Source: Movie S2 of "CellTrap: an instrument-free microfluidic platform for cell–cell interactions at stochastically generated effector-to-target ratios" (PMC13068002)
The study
The authors built a PDMS-on-glass microfluidic chip with 1024 parallel traps, loaded at random by hydrostatic flow, to film small groups of human immune and cancer cells over many hours.

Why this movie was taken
It pairs NK92 natural killer cells (human line, pre-stimulated with IL-2 for 24 h; unlabelled, seen in brightfield) with U87 glioblastoma cells expressing GFP (green). GFP intensity and brightfield shape are used to judge the state of the U87 cells. Title cards separate sections by effector-to-target (E:T) ratio, NK92 number first: 1:1, 2:1, 1:2 and target-only controls (0:≥1); section order is not fully known. Each section shows several traps side by side, with the ratio printed above each trap. Each trap is a channel designed 30 µm wide, ending in two or three narrow filter channels (2 µm wide, 10 µm gap) at the bottom. A clock in hours is printed at top left; the experiment ran about 14 h. Frame interval and scale bar are not given.

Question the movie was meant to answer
How do U87 cells and NK92 cells behave over time when confined together at different E:T ratios, compared with U87 cells alone?

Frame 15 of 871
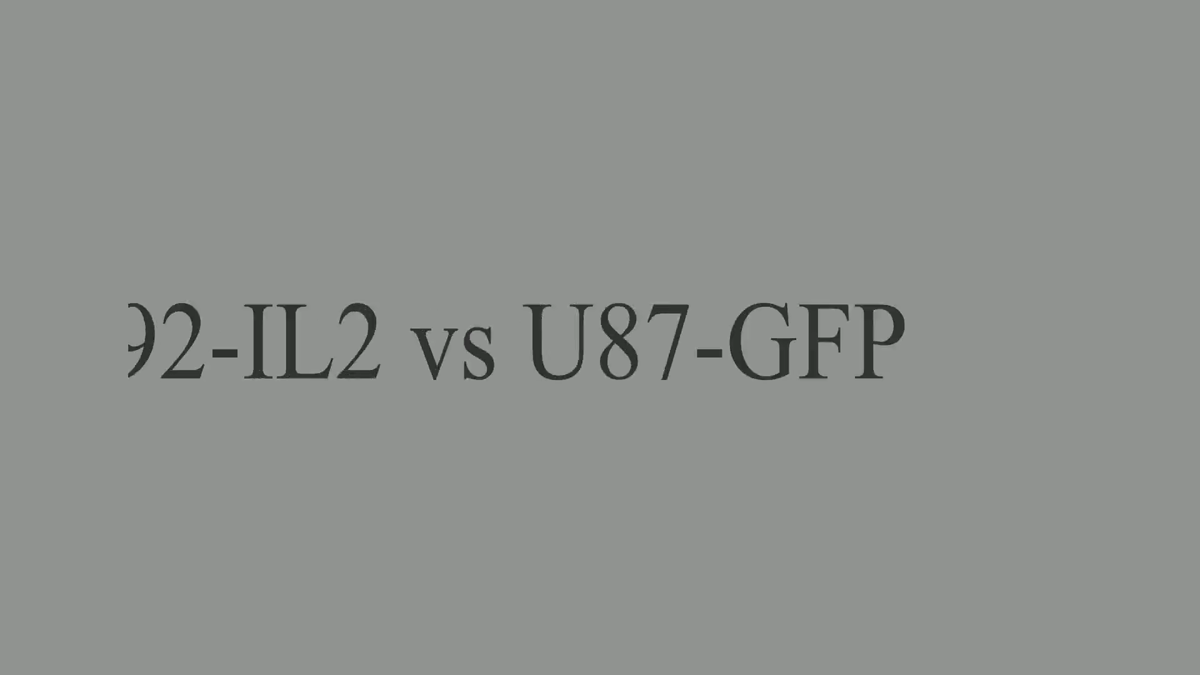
The system is a killer cell confined with its prey. NK92 cells, a human natural killer line, are shut into narrow traps with U87 glioblastoma cells. From other work, NK92 cells lack most inhibitory KIR receptors and recognise tumour cells through activating receptors such as NKp30 and NKG2D. On firm contact they build an immune synapse, move lytic granules to it and release perforin and granzymes; death ligands can add a slower route. IL-2 sustains NK92 cells and raises their cytotoxic readiness, so the 24 h pre-stimulation should bring them in armed. U87 cells are normally adherent and spread on a surface when healthy.

GFP serves as the state reporter, assuming it is free in the U87 cytoplasm: an intact cell should hold it, a perforated membrane should let it leak out quickly, and apoptosis should bring rounding and blebbing, often with slower dimming. The 30 µm channel keeps partners close, so the test is whether one killer suffices, two act faster, or one can kill serially. Target-only traps control for confinement, phototoxicity and bleaching.

For now, the biological state is unknown: the frame is a title card naming NK92-IL2 against U87-GFP, with no cells, contact or GFP signal shown yet.

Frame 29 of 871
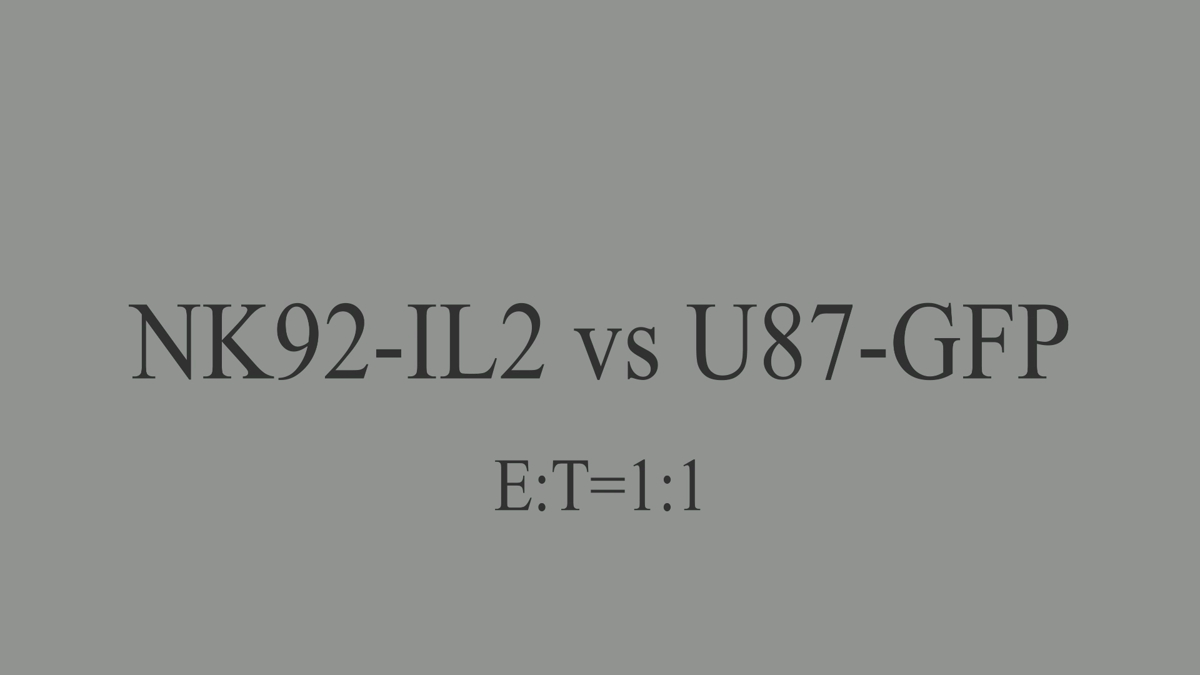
The first test is the simplest encounter: one NK92 cell confined with one U87 cell, as the completed title card now states (E:T = 1:1). No cells are on view yet, so nothing has been learned about killing.

At this ratio the outcome rests on a single killer. It has no partner to add sublethal hits, and the U87 cell has no neighbour to draw the attack away. In other cytotoxic lymphocyte systems, individual killers vary widely in granule content and in how long they take to commit, and some contacts end without a kill; several hits often have to accumulate before a target dies. Replicate 1:1 traps should therefore probably differ, some U87 cells losing GFP early, others late or not at all. The useful comparison will be the delay between first firm contact and any rounding, blebbing or GFP loss in each trap.

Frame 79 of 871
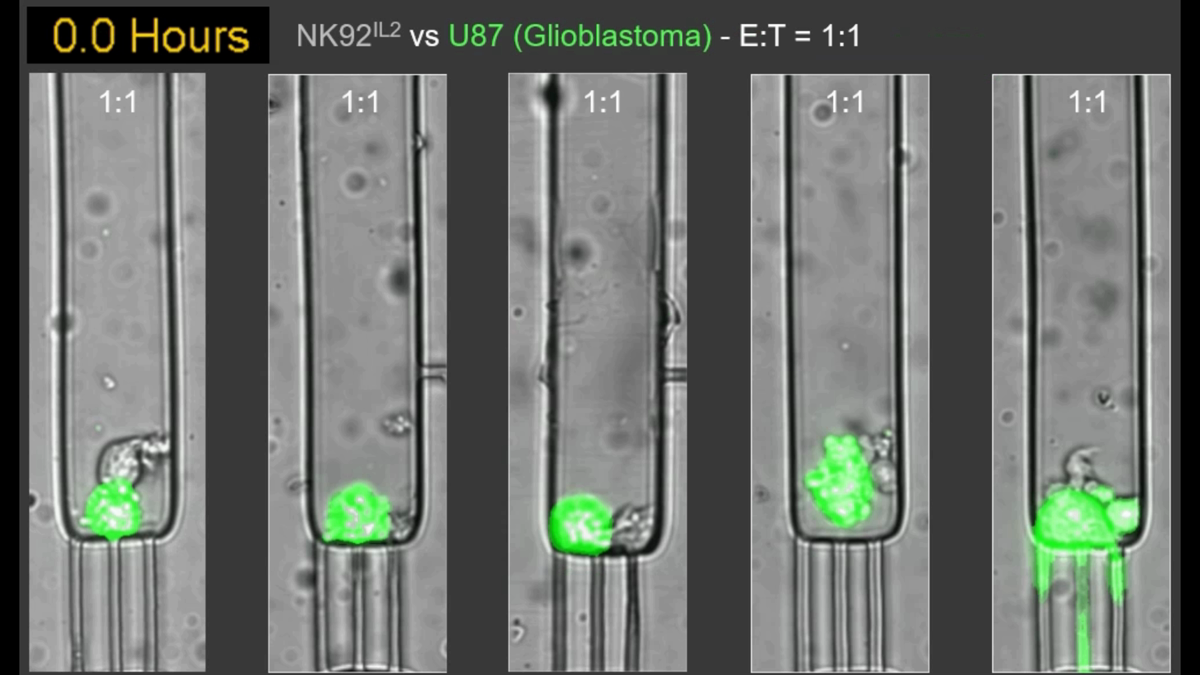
Each of the five U87 cells already has its killer beside it at 0.0 h. The NK92 cell, smaller and unlabelled, touches or nearly touches its target, so search time has been almost removed. This revises my earlier plan: first contact came before filming, so killing delays can only be counted from the clock's start.

All five U87 cells hold strong GFP, so their membranes are still largely sealed. None has spread: three are compact and rounded, and the fourth is knobbly with blebs. That probably reflects recent detachment and loading, although an early NK92 hit cannot be excluded in the blebbed cell. The fifth U87 cell sends GFP-filled extensions into the 2 µm filters, probably cytoplasm pushed in by loading flow, and has a round lobe beside it that could be a large bleb or a fragment.

The NK92 cells in the first and fifth traps are elongated with a trailing tail, the polarised shape of a motile lymphocyte. Contact alone does not show a lytic synapse.

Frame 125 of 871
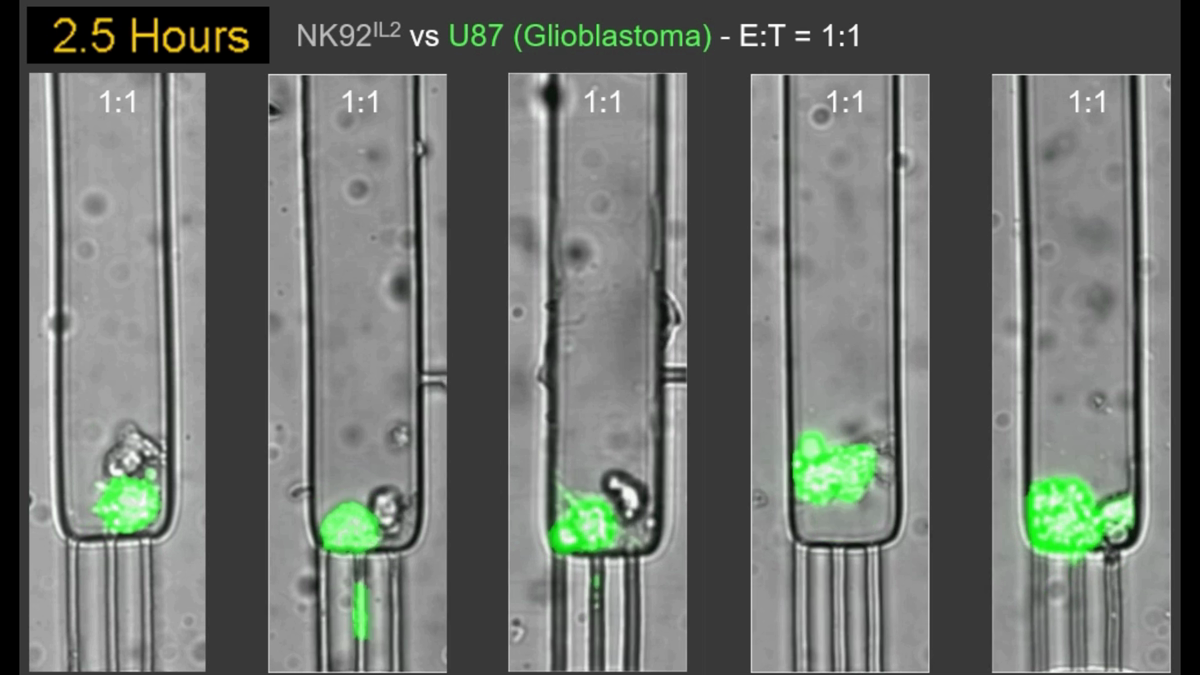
The U87 cells are recovering from loading and actively reshaping beside their killers, and all five still hold strong GFP at 2.5 h, so none shows gross membrane perforation. Four of the traps then step on to the next set of images just before the clock leaves 2.5 h, so the later shapes described here belong to 5.0 h.

The second U87 cell is knobbly at 2.5 h, then smooths into a dome, with a GFP-filled rod in the central filter. The fourth is smooth-lobed at 2.5 h, then knobbly again. Reversible blebbing like this fits cortical actomyosin contractility, which weakens the early-hit idea for the fourth cell. The fifth has withdrawn most of its filter extensions by 2.5 h, probably by cytoskeletal recoil after loading.

The third U87 cell spreads into an angular shape with GFP threads in two filters, then contracts, leaving thin strands that are probably retraction fibres. Its NK92 partner changes from elongated along the wall to compact. That could mean a stopped killer engaging its target, but ordinary motility would look similar.

In the fifth trap, the NK92 cell on top of its target gives way to a cluster of small granules at 2.5 h, possibly a fragmenting killer; afterwards only a granular body beside the small lobe is seen.

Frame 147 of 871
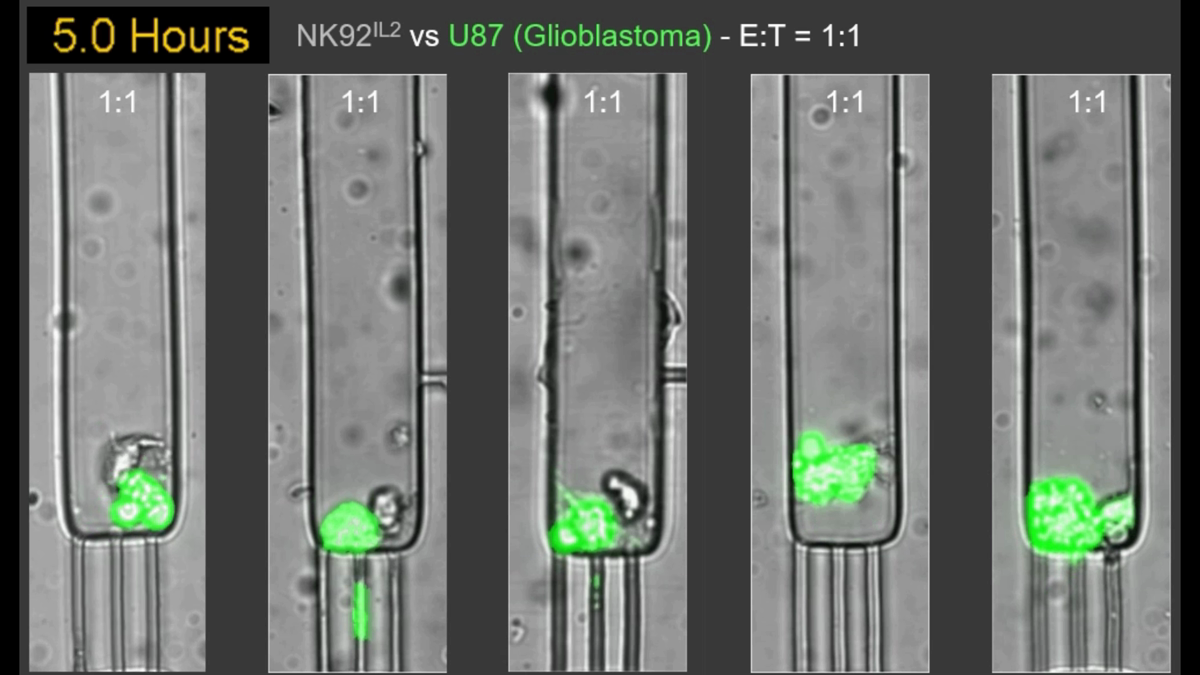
The first U87 cell has changed its mode of deformation under its killer. Its many fine surface projections have given way to a few large, smooth lobes, two with paler centres. Strong GFP argues against gross perforation, but not against early apoptosis, in which a contractile cortex can bleb while the membrane stays sealed. Alternatives are confinement stress, with cortical blebs or vacuoles, or a non-lethal NK92 hit.

The unlabelled NK92 partner, compact at 2.5 h, is now a broader, angular, arching body against the target and the wall. This could be a lymphocyte flattening onto its target, as in synapse formation, but the clear area under the arch could also be a swollen NK92 cell or a GFP-poor bleb.

The other four pairs keep the shapes they had just taken on, which already belonged to this time point, so their dome, retraction fibres, knobs and withdrawn extensions are the 5.0 h state. All five U87 cells therefore hold strong GFP at 5.0 h, without ballooning, after five hours beside a killer.

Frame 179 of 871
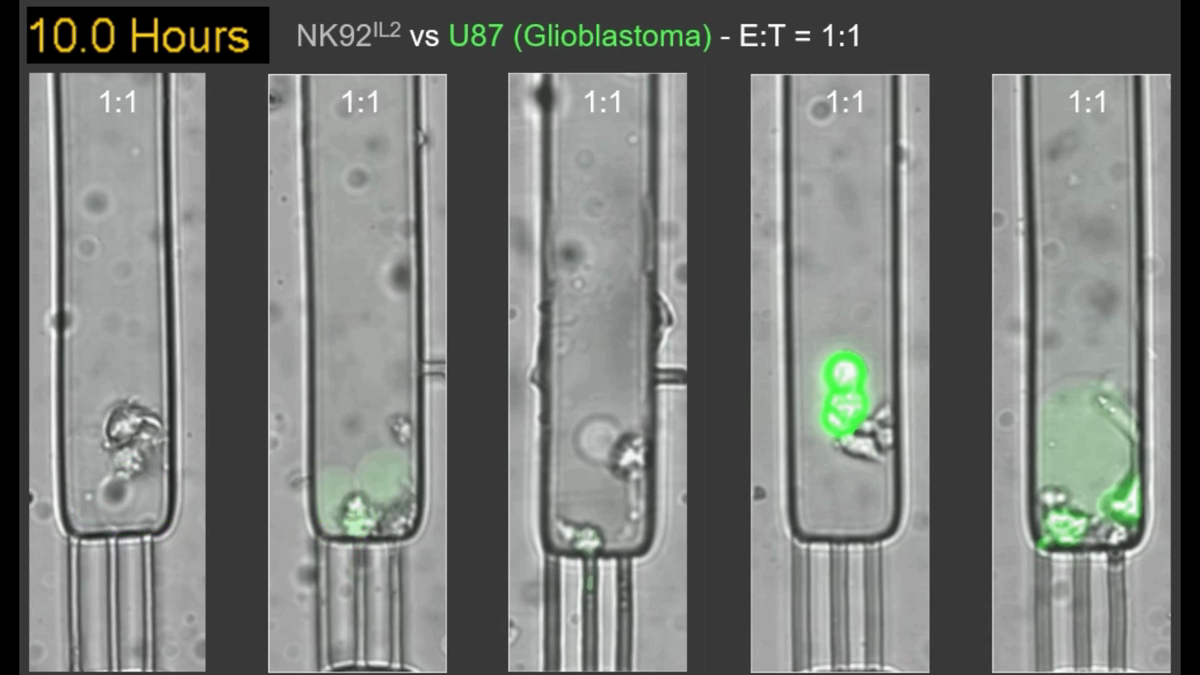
Four of the five U87 cells lose their integrity between 7.5 and 10 h, after all five still held strong GFP at 7.5 h, so these deaths come late despite contact from the start. The first U87 cell, already swollen into smooth lobes by 7.5 h, has lost its GFP and left granular debris beside its NK92 partner. The second and fifth leave shrunken remnants under large, faintly GFP-filled balloons, and the third leaves a nearly empty clear bubble and a small residue. In the fifth trap, the smaller GFP-filled lobe stretches along the wall by 7.5 h and is still bright beside the balloon at 10 h. It is probably a second U87 cell or a large fragment, so that trap's 1:1 label is uncertain.

Such ballooning fits failed volume control: water enters, membrane lifts off the cortex, and GFP dilutes and leaks. In other systems, granzyme-triggered apoptosis can end this way through secondary necrosis or gasdermin pores (PMC7794676); which route operates here is unknown.

The fourth U87 cell stays bright but rounds into smooth lobes, with its NK92 cell still attached: alive or early apoptotic. The delay suggests slow or cumulative killing, but confinement or light damage remains possible until the target-only controls.

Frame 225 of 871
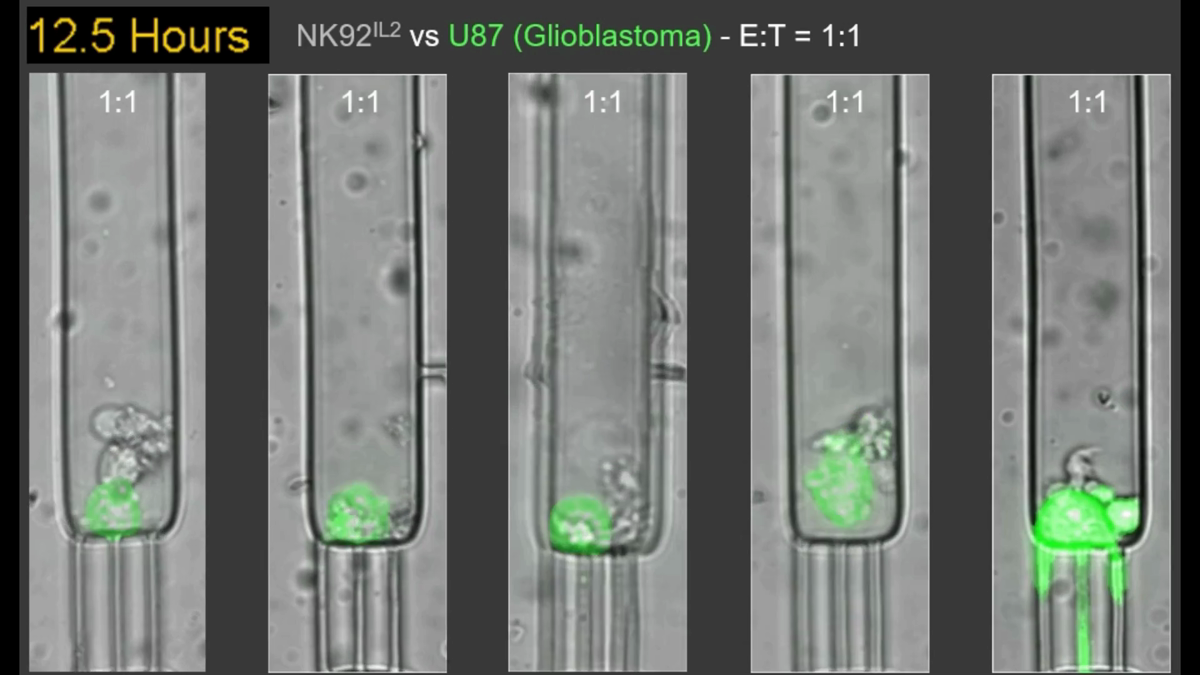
The fourth U87 cell, the last intact principal target, dies between 10 and 12.5 h, so the main target in all five 1:1 traps has now failed despite contact from the start. Its bright, smooth lobes disappear, leaving a granular residue with specks of GFP against its NK92 partner and perhaps a faint GFP haze in the channel. This suggests that the smooth lobes at 10 h were already a dying stage, with membrane rupture then releasing cytoplasm. In the second and third traps, the balloons fade as the remaining GFP escapes.

The killers may be failing too. The NK92 bodies look granular and ragged, and in the first trap a smooth, GFP-free balloon now bulges from the cluster where the NK92 cell sits. That could be a swelling killer, or a late blister from the corpse.

The fifth trap shows its 0.0 h image again, so it gives no 12.5 h result, including for the GFP-filled body on its wall. The pale round GFP-filled cells overlying the debris elsewhere are likewise 0.0 h images blended in as the section ends, not recovered targets. The target-only controls remain essential.

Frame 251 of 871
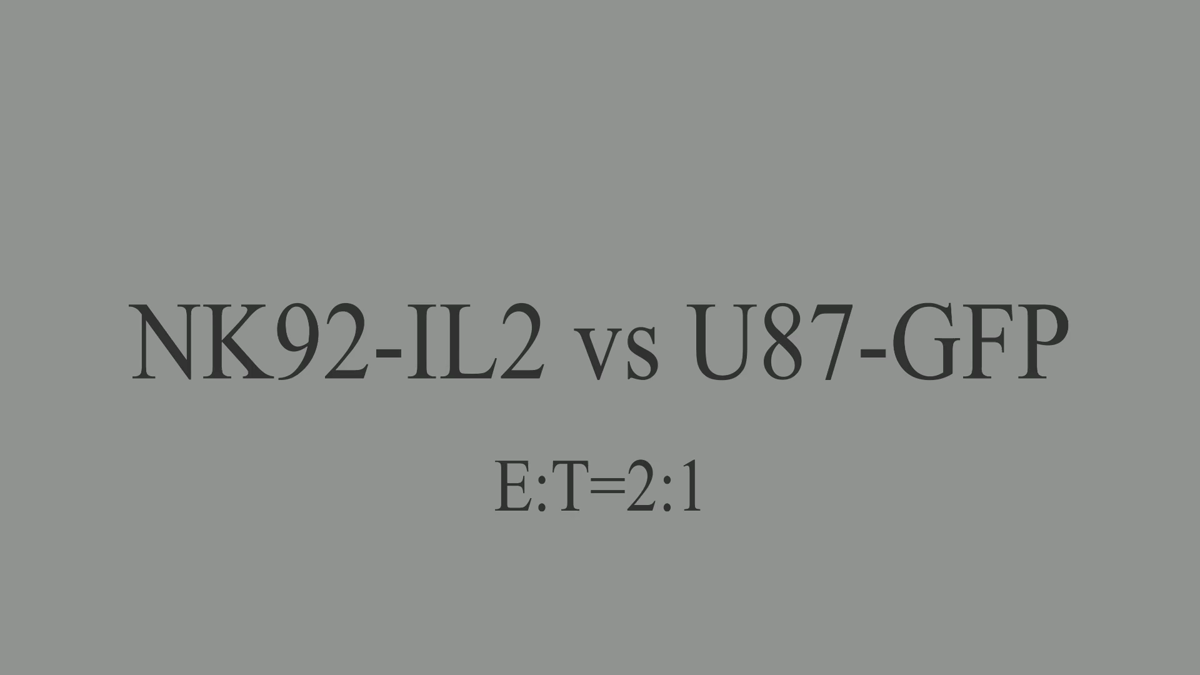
The encounter now changes to two NK92 killers confined with one U87 cell, as the title card states (E:T = 2:1). No cells are on view yet, so nothing about cooperation has been seen.

The benchmark is four of five principal U87 targets failing between 7.5 and 10 h, and the other by 12.5 h. That clustering is tighter than I predicted from variable killers, and suggests either many small steps adding up in each target or a stress shared by all traps. If NK92 hits limit the rate, a second killer should deliver them sooner and bring ballooning and GFP loss forward. Unchanged timing would instead point to a slow death programme inside the U87 cell, or to confinement or light damage. Time points 2.5 h apart can reveal only large shifts.

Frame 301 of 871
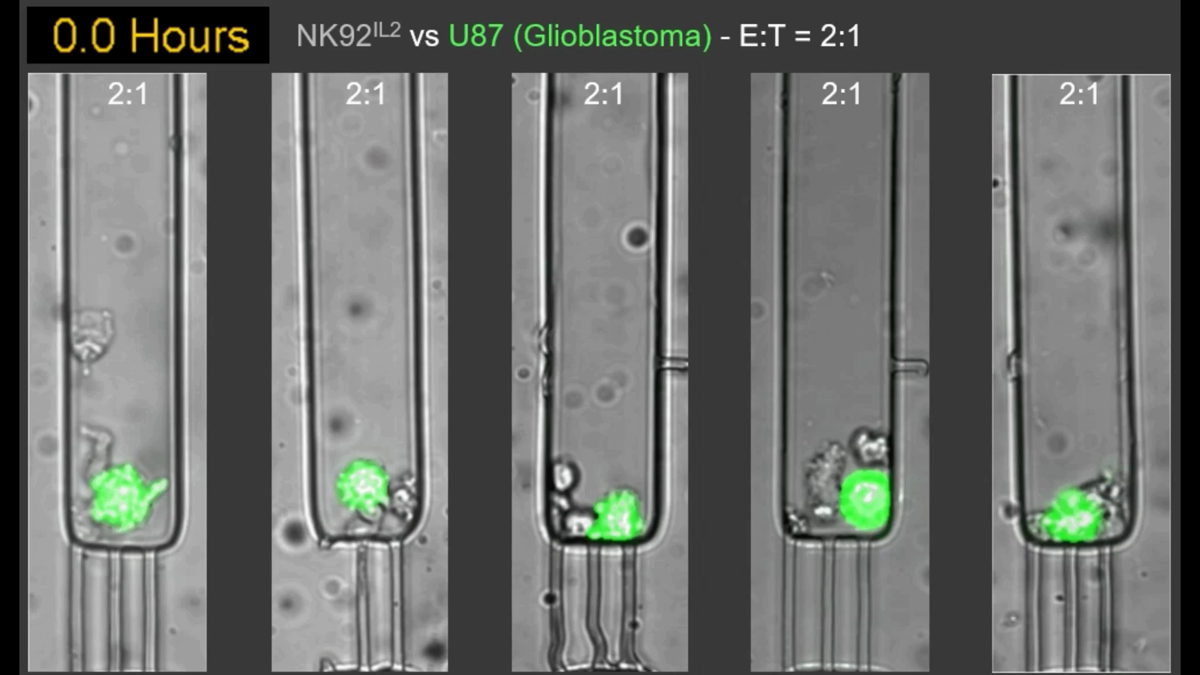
Each U87 cell now faces two killers, but the 2:1 label does not guarantee two simultaneous attacks. In the first trap, one NK92 cell bends against its target while the other sits along the wall, roughly a channel width away. Its broad end points up the channel and its narrow tail toward the target, a polarised shape suggesting it may be crawling away. Unlabelled bodies cluster close to the U87 cell in the other four traps, on two sides in the fifth.

All five targets hold strong GFP, so they start with largely sealed membranes. Four are knobbly, the first with a GFP-filled projection, and the fourth is a smooth sphere. As at the 1:1 start, this surface blebbing probably reflects detachment and loading rather than killing.

In the fourth trap, one unlabelled body is dull and granular, the other compact and refractile. If the dull one is a failing NK92 cell, its effective ratio is nearer 1:1.

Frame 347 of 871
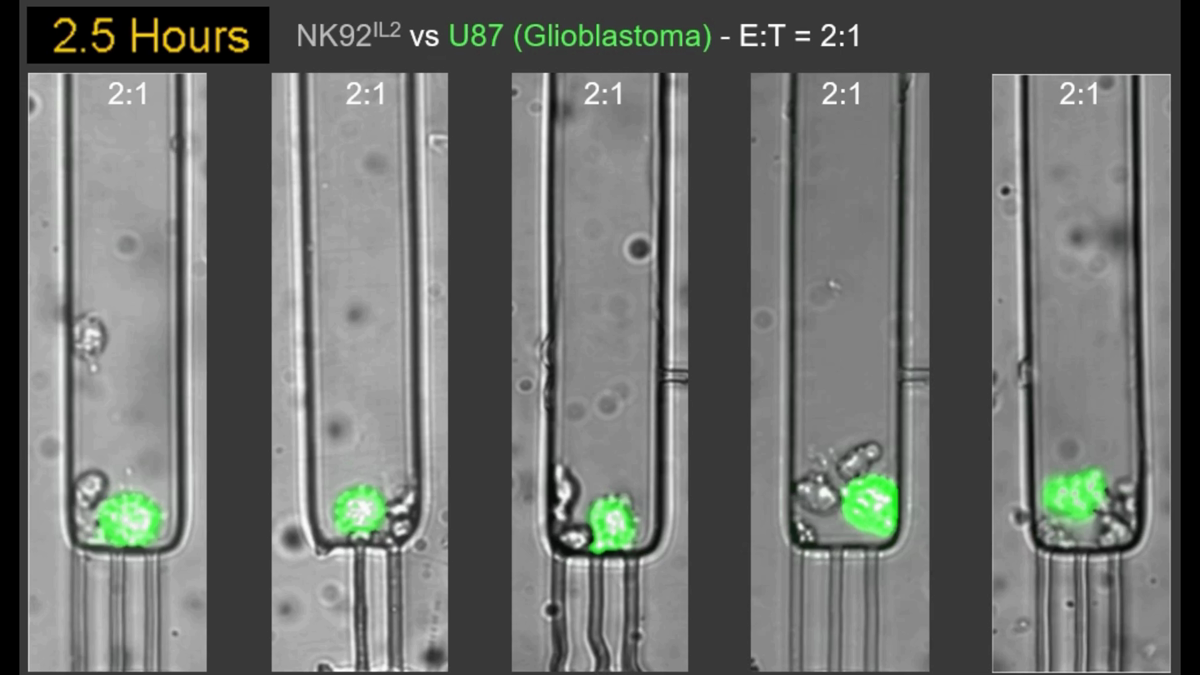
A second killer has not caused early gross lysis: all five U87 cells keep strong GFP at 2.5 h, as in the 1:1 traps. This does not exclude sublethal hits or early apoptosis, which can leave the membrane sealed.

The first U87 cell withdraws its projection and rounds up, while the fourth turns from a smooth sphere into an angular, textured cell, so its cortex is still remodelling. The fifth becomes lobed and sits farther from the filters, with unlabelled bodies now below and beside it. NK92 cells may have crawled under and displaced it, though residual flow could do the same.

In the first trap, the bent NK92 cell becomes compact against its target, and a second, granular unlabelled body lies in the corner below it, also touching the U87 cell. The distant one rounds without travelling, so my suggestion that it was crawling away now looks wrong. If both near bodies are NK92 cells, two killers are still within reach there; the granular one could instead be debris. In the fourth trap, the dull body gives way to a compact, refractile one, weakening my failing-killer idea, while the other NK92 cell elongates and shifts off the wall. Those killers appear motile, but no synapse is resolved.

